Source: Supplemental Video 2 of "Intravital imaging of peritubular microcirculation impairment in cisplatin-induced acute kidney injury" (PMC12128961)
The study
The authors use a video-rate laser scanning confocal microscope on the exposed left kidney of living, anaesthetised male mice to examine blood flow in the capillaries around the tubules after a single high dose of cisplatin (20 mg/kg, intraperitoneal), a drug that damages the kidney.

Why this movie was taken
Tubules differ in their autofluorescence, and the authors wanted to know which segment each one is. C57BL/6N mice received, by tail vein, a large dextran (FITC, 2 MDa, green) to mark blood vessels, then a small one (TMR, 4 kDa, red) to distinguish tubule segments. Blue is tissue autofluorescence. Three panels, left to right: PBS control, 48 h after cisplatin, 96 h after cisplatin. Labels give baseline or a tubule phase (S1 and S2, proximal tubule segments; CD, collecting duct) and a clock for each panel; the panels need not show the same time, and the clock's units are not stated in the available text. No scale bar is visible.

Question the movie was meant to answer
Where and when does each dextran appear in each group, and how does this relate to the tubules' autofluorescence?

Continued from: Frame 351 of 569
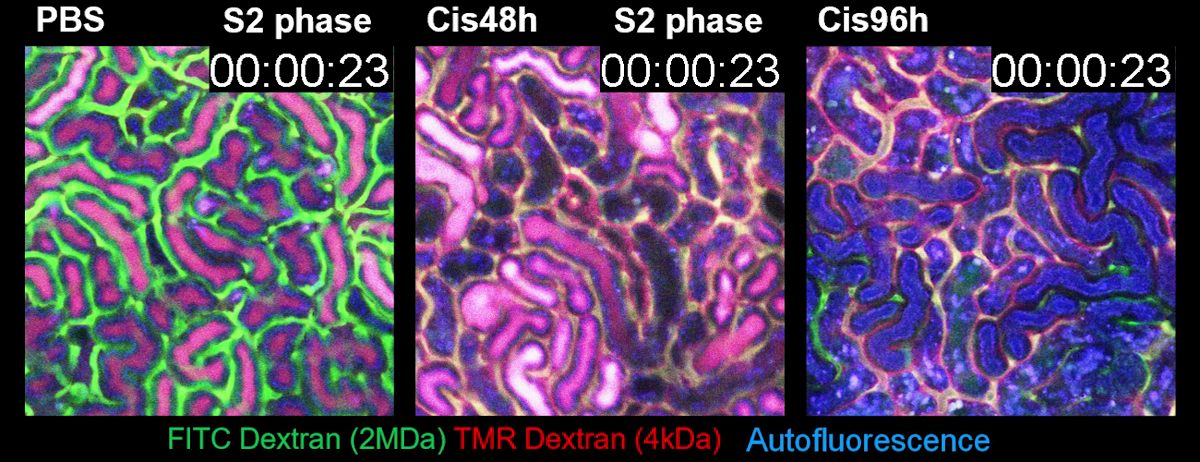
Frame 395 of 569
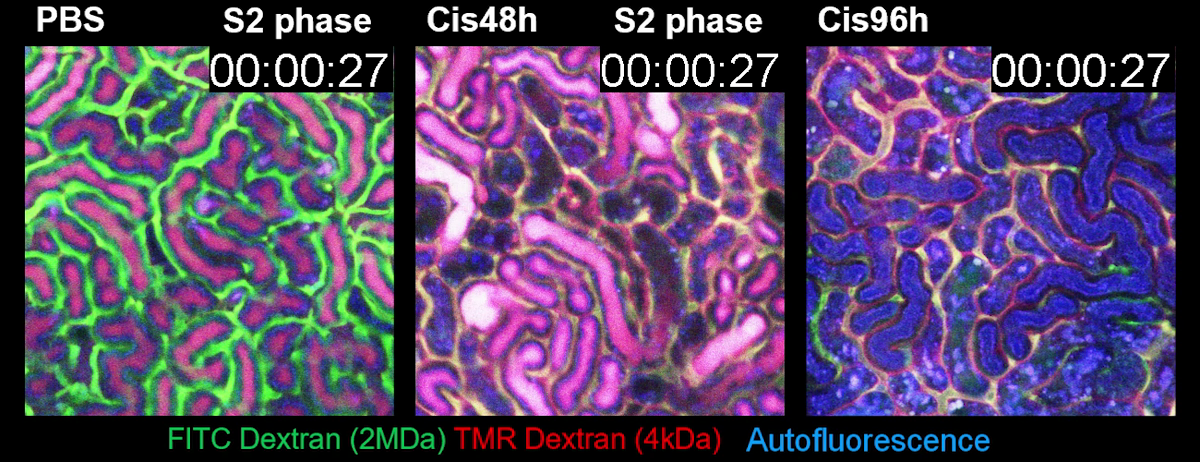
The 48 h nephrons keep moving filtrate downstream, and their early segments continue to clear. In the long central tubule, TMR brightens along the lumen and reaches its far bend by clock 27. A trace then appears at the near end of the wide, dark tubule beside it. The two are probably one nephron folded back on itself, though the join is not clearly in view. If so, this dark lumen was empty because it lies downstream, not because its nephron failed to filter. Another tubule beside granular profiles also gains TMR, while many of those profiles still exclude it.

Several first-filled lumens, including the coiled group, lose a little more brightness as the rounded profile and broad tubule intensify. Washout is slow but occurring, which argues against complete blockage downstream of them.

At 96 h, TMR stays in vessels and rims without clear lumen entry, so filtration remains undetected. In PBS, S2 lumens change little.

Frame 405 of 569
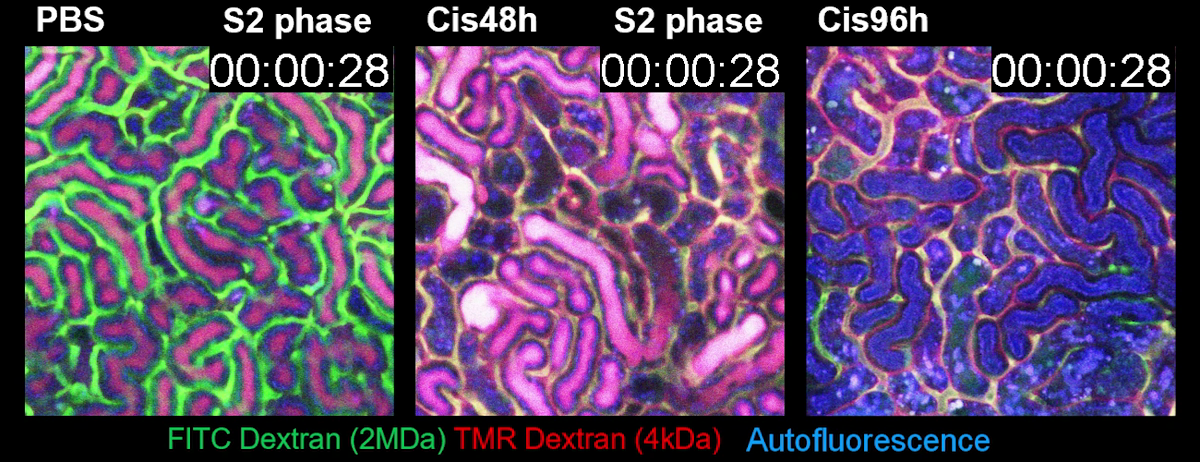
The folded nephron at 48 h pushes its filtrate round the bend. By clock 28, TMR is brighter at the near end of the wide, previously dark tubule and reaches further along it, fading toward a far end that is still almost free of tracer. The filled lumen and this one now nearly meet at the bend with similar TMR, which strengthens the reading that they are one tubule, so its emptiness reflected late arrival.

The graded front probably reflects tracer spreading out as it flows. It covers somewhat less than one tubule width per clock unit and does not clearly slow on entering the wider limb, so slow filtrate supply or resistance further downstream would explain its pace better than local widening alone. In PBS, by contrast, long proximal lumens lit up along most of their visible length within one or two clock units. An open path past the bend argues against a complete block there. Nearby granular profiles still exclude TMR, so they are either further downstream or poorly supplied with filtrate.

PBS changes little, and at 96 h TMR stays in vessels and rims with no clear lumen entry.

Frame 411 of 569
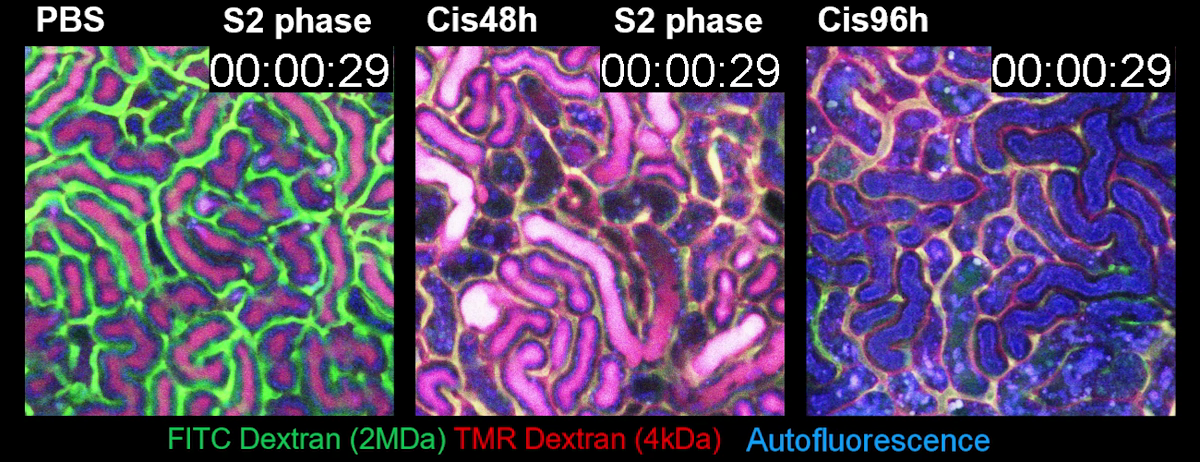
The folded nephron at 48 h keeps delivering filtrate beyond its bend. Within one clock unit, the wide limb gains TMR along the part already labelled, and the front moves past its midpoint, leaving only a faint trace at the far end. TMR now falls in one continuous gradient from the bright upstream limb, round the bend and into the wide limb, which further supports a single tubule with flow in that direction. The upstream limb stays bright, so tracer is still being supplied rather than just spreading from a spent pulse.

The tracer reaches almost to the edge of the wide limb, which suggests a thinned epithelium around a dilated lumen. Granules along that edge keep their places as the front passes, so they are probably held in or on the wall. Another long tubule nearby also brightens, while adjacent granular profiles still exclude TMR.

PBS changes little. At 96 h, the small dextran remains in vessels and rims without clear lumen entry.

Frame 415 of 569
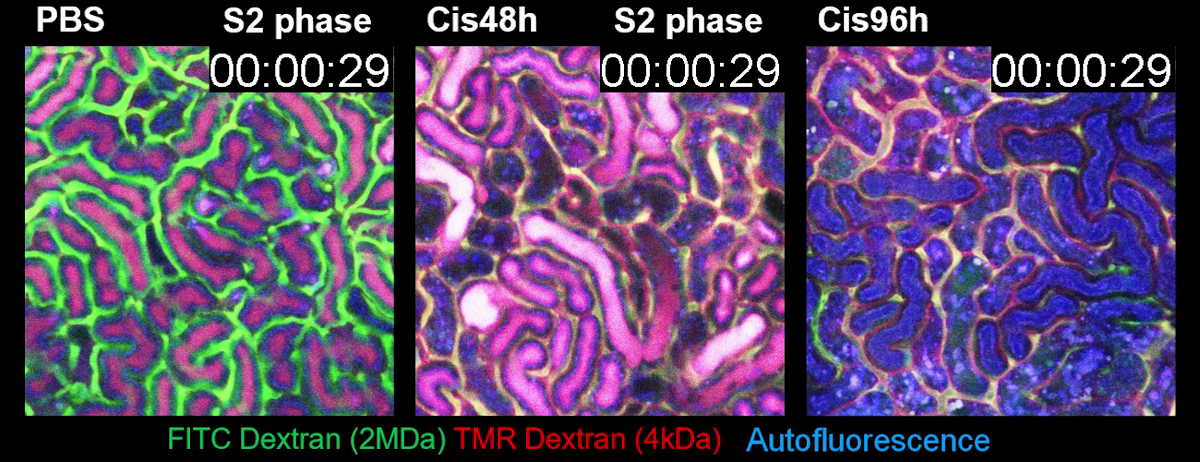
The kidneys do not visibly change: all three clocks stay at 29, both dextrans keep their distribution, and the 48 h tracer front stays where it was. This is the same time point, so the pause says nothing about whether flow has stopped.

The steady view does clarify the 96 h tissue. Around many smooth tubules, the thin TMR rim lies outside a dark band, and the band directly borders the autofluorescent part of the epithelium. The inner part of each band is therefore probably weakly autofluorescent basal cytoplasm, and these bands alone are weak evidence of lost perfusion. The uneven arrival of TMR in labelled vessels still supports patchy flow.

The smooth 48 h tubules have a dim centre where the tracer now lies. Several of the 96 h ones lack it: autofluorescence runs almost evenly across their inner width, with no clear TMR. Nearly collapsed lumens, or lumens filled with autofluorescent material, would fit little filtrate arriving, though the optical plane could also hide an open lumen.

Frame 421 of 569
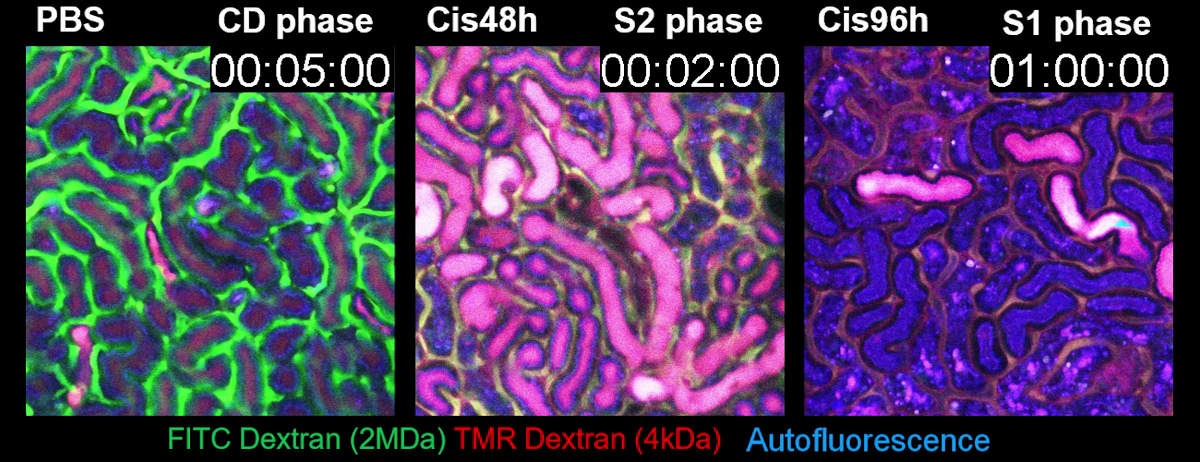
The clock reads as hours:minutes:seconds, so the three kidneys have jumped by different times. In PBS, at 5 minutes, most proximal lumens have faded and TMR lies in a few narrow profiles, at least two of which were dark through S1 and S2. Filtrate has therefore reached the segments labelled collecting duct, where water reabsorption probably concentrates the dextran, as in other intravital work (PMC8988037); that work could not tell them from distal tubules without a marker.

At 48 h, only 2 minutes in, the folded nephron's wide limb matches its dimmer upstream limb, and several wide, dark neighbours have filled, including the bean-shaped one. These were mostly late rather than unfiltering, though some granular profiles still exclude tracer.

At 96 h, after 1 hour, a few smooth, strongly autofluorescent tubules hold intense TMR, now labelled S1, while most stay empty. So filtration survives in some nephrons. In one, TMR stops just past a bend, short of a limb that is still empty. The filled tubules had shown no dim centre; their lumens probably opened, although uptake into the epithelium could contribute. Such intense TMR could mean slow outflow or late arrival. A large debris-filled profile also gains weak, diffuse TMR, perhaps leaking across an injured wall. Vascular signal is weaker for both dextrans, through clearance, bleaching or changed imaging settings.

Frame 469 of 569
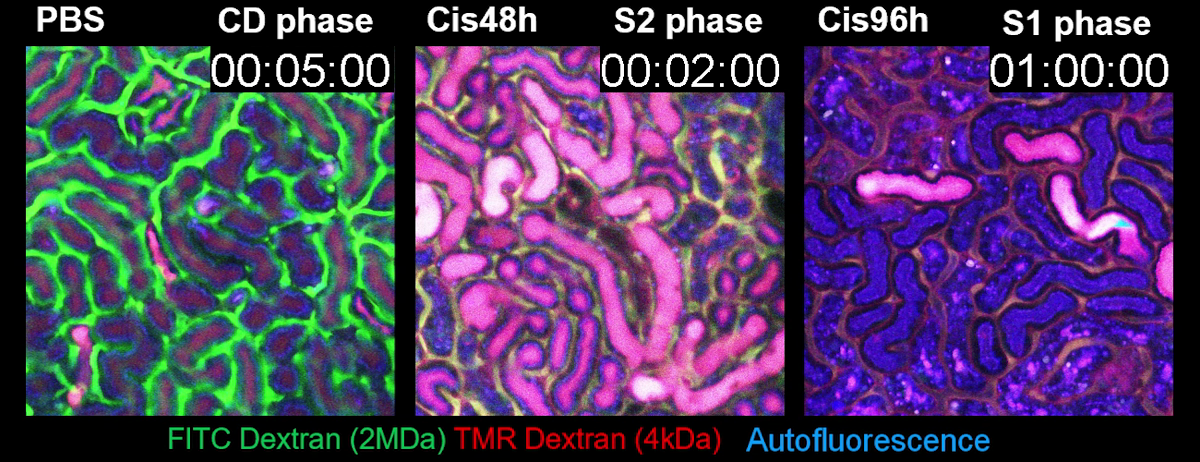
The kidneys do not visibly change: all three clocks hold, and even fine texture repeats, so this is probably one held image per group and says nothing about continuing flow.

It does limit how the 96 h result can be read. No time points are shown between about 29 seconds and 1 hour, so filtrate entered those few S1 tubules somewhere in that gap, and intense TMR alone cannot separate late arrival from retention.

In the filled 96 h tubules, TMR spans almost the whole width that was strongly autofluorescent before filling and still is in empty neighbours, yet a dark band still separates it from the interstitial rim. The remaining basal epithelium may therefore still hold filtrate in, with no gross backleak there. A distended lumen or tracer taken up by the cells would both fit. Apart from the weak, diffuse TMR in one large debris-filled profile, the debris-rich tubules show no comparable filling, whether through poor filtration, obstruction or downstream position.

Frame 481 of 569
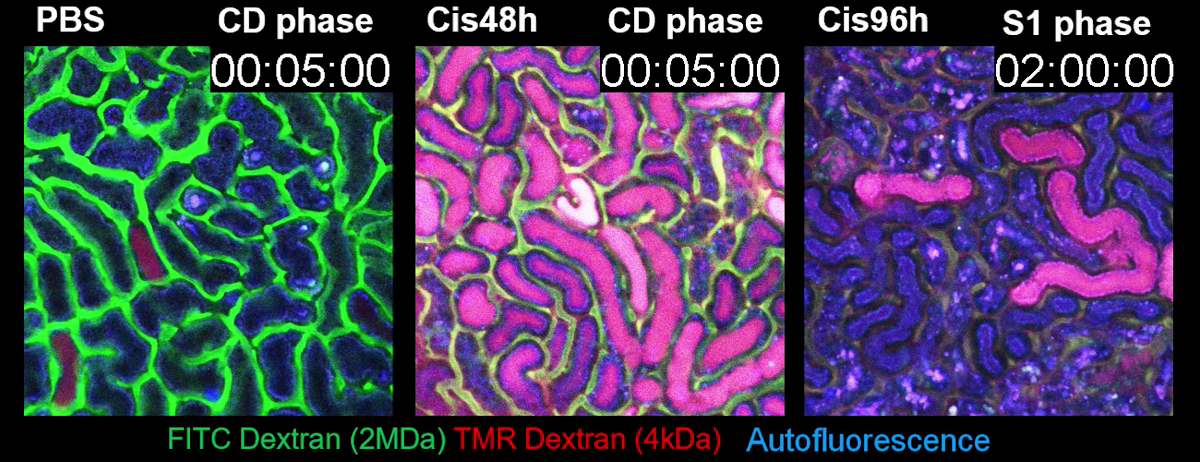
The 48 h kidney now delivers filtrate to its collecting ducts by 5 minutes. The coiled profile and slender tubule lying between the proximal limbs, dark with weakly autofluorescent walls at 2 minutes, now hold the most intense TMR in the field. Downstream water reabsorption therefore probably still concentrates the dextran, and at least some nephrons are open that far. Unlike PBS, proximal lumens stay filled, though dimmer, so clearance is prolonged. Capillaries lose TMR relative to 2 MDa dextran as plasma clears; roughly a quarter of tubule profiles, mostly granular, still exclude TMR, so poor filtration or blockage there gains weight.

At 96 h, after 2 hours, TMR dims in the filled tubules but continues round a bend into the limb that was in view and empty at 1 hour. Very slow flow would explain both, though a depth shift could contribute to the dimming. The phase is still S1.

PBS keeps its clock but probably shows another plane, with TMR confined to two weakly autofluorescent ducts.

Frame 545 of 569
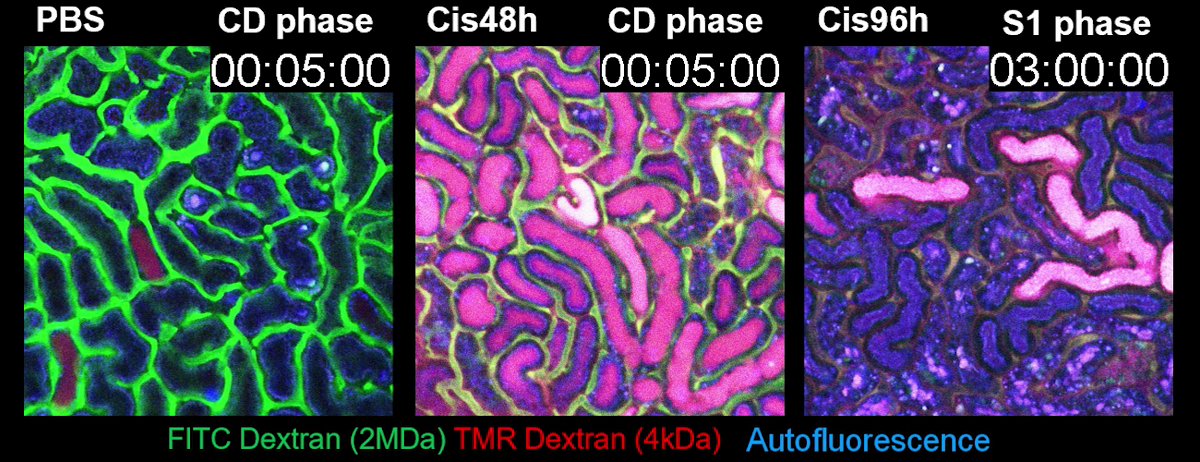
At 96 h, the few filtering nephrons still hold the 4 kDa dextran in S1 after 3 hours, whereas both other groups had reached the collecting-duct phase by 5 minutes. TMR becomes more intense in every filled tubule, and the limb that was dimmer at 2 hours now nearly matches the others. Tracer is therefore being retained, probably concentrated by water reabsorption or topped up by residual filtration. My reading of the 2-hour dimming as slow outflow is now less secure, since it could have been a depth effect; granules near these tubules also change appearance between the two times.

Only one further tubule, at the field's edge, clearly gains TMR. Most neighbours with the same strong autofluorescence remain empty, so similar tubules differ in filtrate delivery, and autofluorescence alone does not predict filling. No collecting duct gains recognisable TMR. Near-stagnant flow fits downstream obstruction or very low filtration pressure, which this movie cannot separate. PBS and 48 h remain held images.

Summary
Glomeruli filter plasma into S1. S2 and later segments then carry the filtrate to the collecting ducts, while peritubular capillaries supply the tubules. The 2 MDa dextran outlined capillaries in all groups, over about 38% of the field in PBS, 25% at 48 h and 14% at 96 h. In PBS, the 4 kDa dextran reached capillaries by 4 s, S1 lumens at 5–6 s and the S2 phase at 12 s. By 5 min proximal lumens had largely cleared and tracer lay in collecting ducts, probably concentrated by water reabsorption.

At 48 h after cisplatin, capillary delivery was later and patchier; a few lumens filled by 6 s, with S1 labelled at 8 s and S2 at 18 s. Filtrate crept along wide lumens and reached collecting ducts by 5 min, but proximal lumens stayed filled. At 96 h, tracer entered a few vessels at 8–9 s, then thin rims around tubules, but no clear lumen by 29 s. At 1 h a few S1 tubules held it, by 2 h it had moved one limb further, and at 3 h it was still there, so filtration survived in few visible nephrons, with little onward flow.

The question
Partly answered. The 2 MDa dextran stayed largely vascular from frame 61. In PBS, the small dextran filled bluish-walled tubules first (S1, frames 171–211), then tubules with FITC-channel haze (S2, frame 281), then ducts (frames 421–545). The ratio of FITC-channel to blue baseline signal rose with filling time (rank correlation 0.79 over 43 lumens), so autofluorescence tracks segment. This agrees with other work on mouse S1 and S2 (PMC9522658) and on weakly autofluorescent distal tubules and collecting ducts (PMC8988037). At 48 h, smooth, strongly autofluorescent tubules include S1 (frame 205), wide, mostly dimmer ones fill later (frames 351–421), and weakly autofluorescent ducts last (frame 481). Brightness alone does not separate them, because granular profiles can be as bright as S1; about a quarter of profiles, mostly granular, remain unfilled and unassigned. At 96 h, filled tubules are smooth and strongly autofluorescent (frames 421–545), but most lookalikes stay empty and no later phase appears. Each group is one field, with gaps between time points.

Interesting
1. Similar-looking S1 tubules at 96 h divide into a few intensely filled and many empty ones. Downstream blockage could retain tracer in the former, while filtration may have failed in the latter. The split is clear, its cause uncertain. Measuring single-nephron filtration and tubular pressure, then tracing nephrons in cleared tissue for casts, would test it.

2. A probably folded nephron at 48 h carries a graded front into a lumen about twice as wide as nearby S1 coils (frames 351–411). The front takes about ten seconds to traverse it, while PBS lumens lit up along most of their visible length in one or two, and it does not clearly slow in the wide limb. Low filtrate supply or downstream resistance may set the pace and prolong exposure to filtered toxins. I am confident of slow advance, moderately of dilation. Measuring lumen width and front speed in the same tubules before and after cisplatin would test this.

3. At 96 h, some vessels gain the small dextran while neighbours carry only the large one (frames 205–281), and a few still do at 29 s. PBS shows such patchiness too, but only for a few seconds. Plasma may be trapped in stagnant capillaries. Uneven exchange is well supported; stasis is a guess. Tracking red cells and labelling leukocytes or platelets could separate slow flow from plugging.

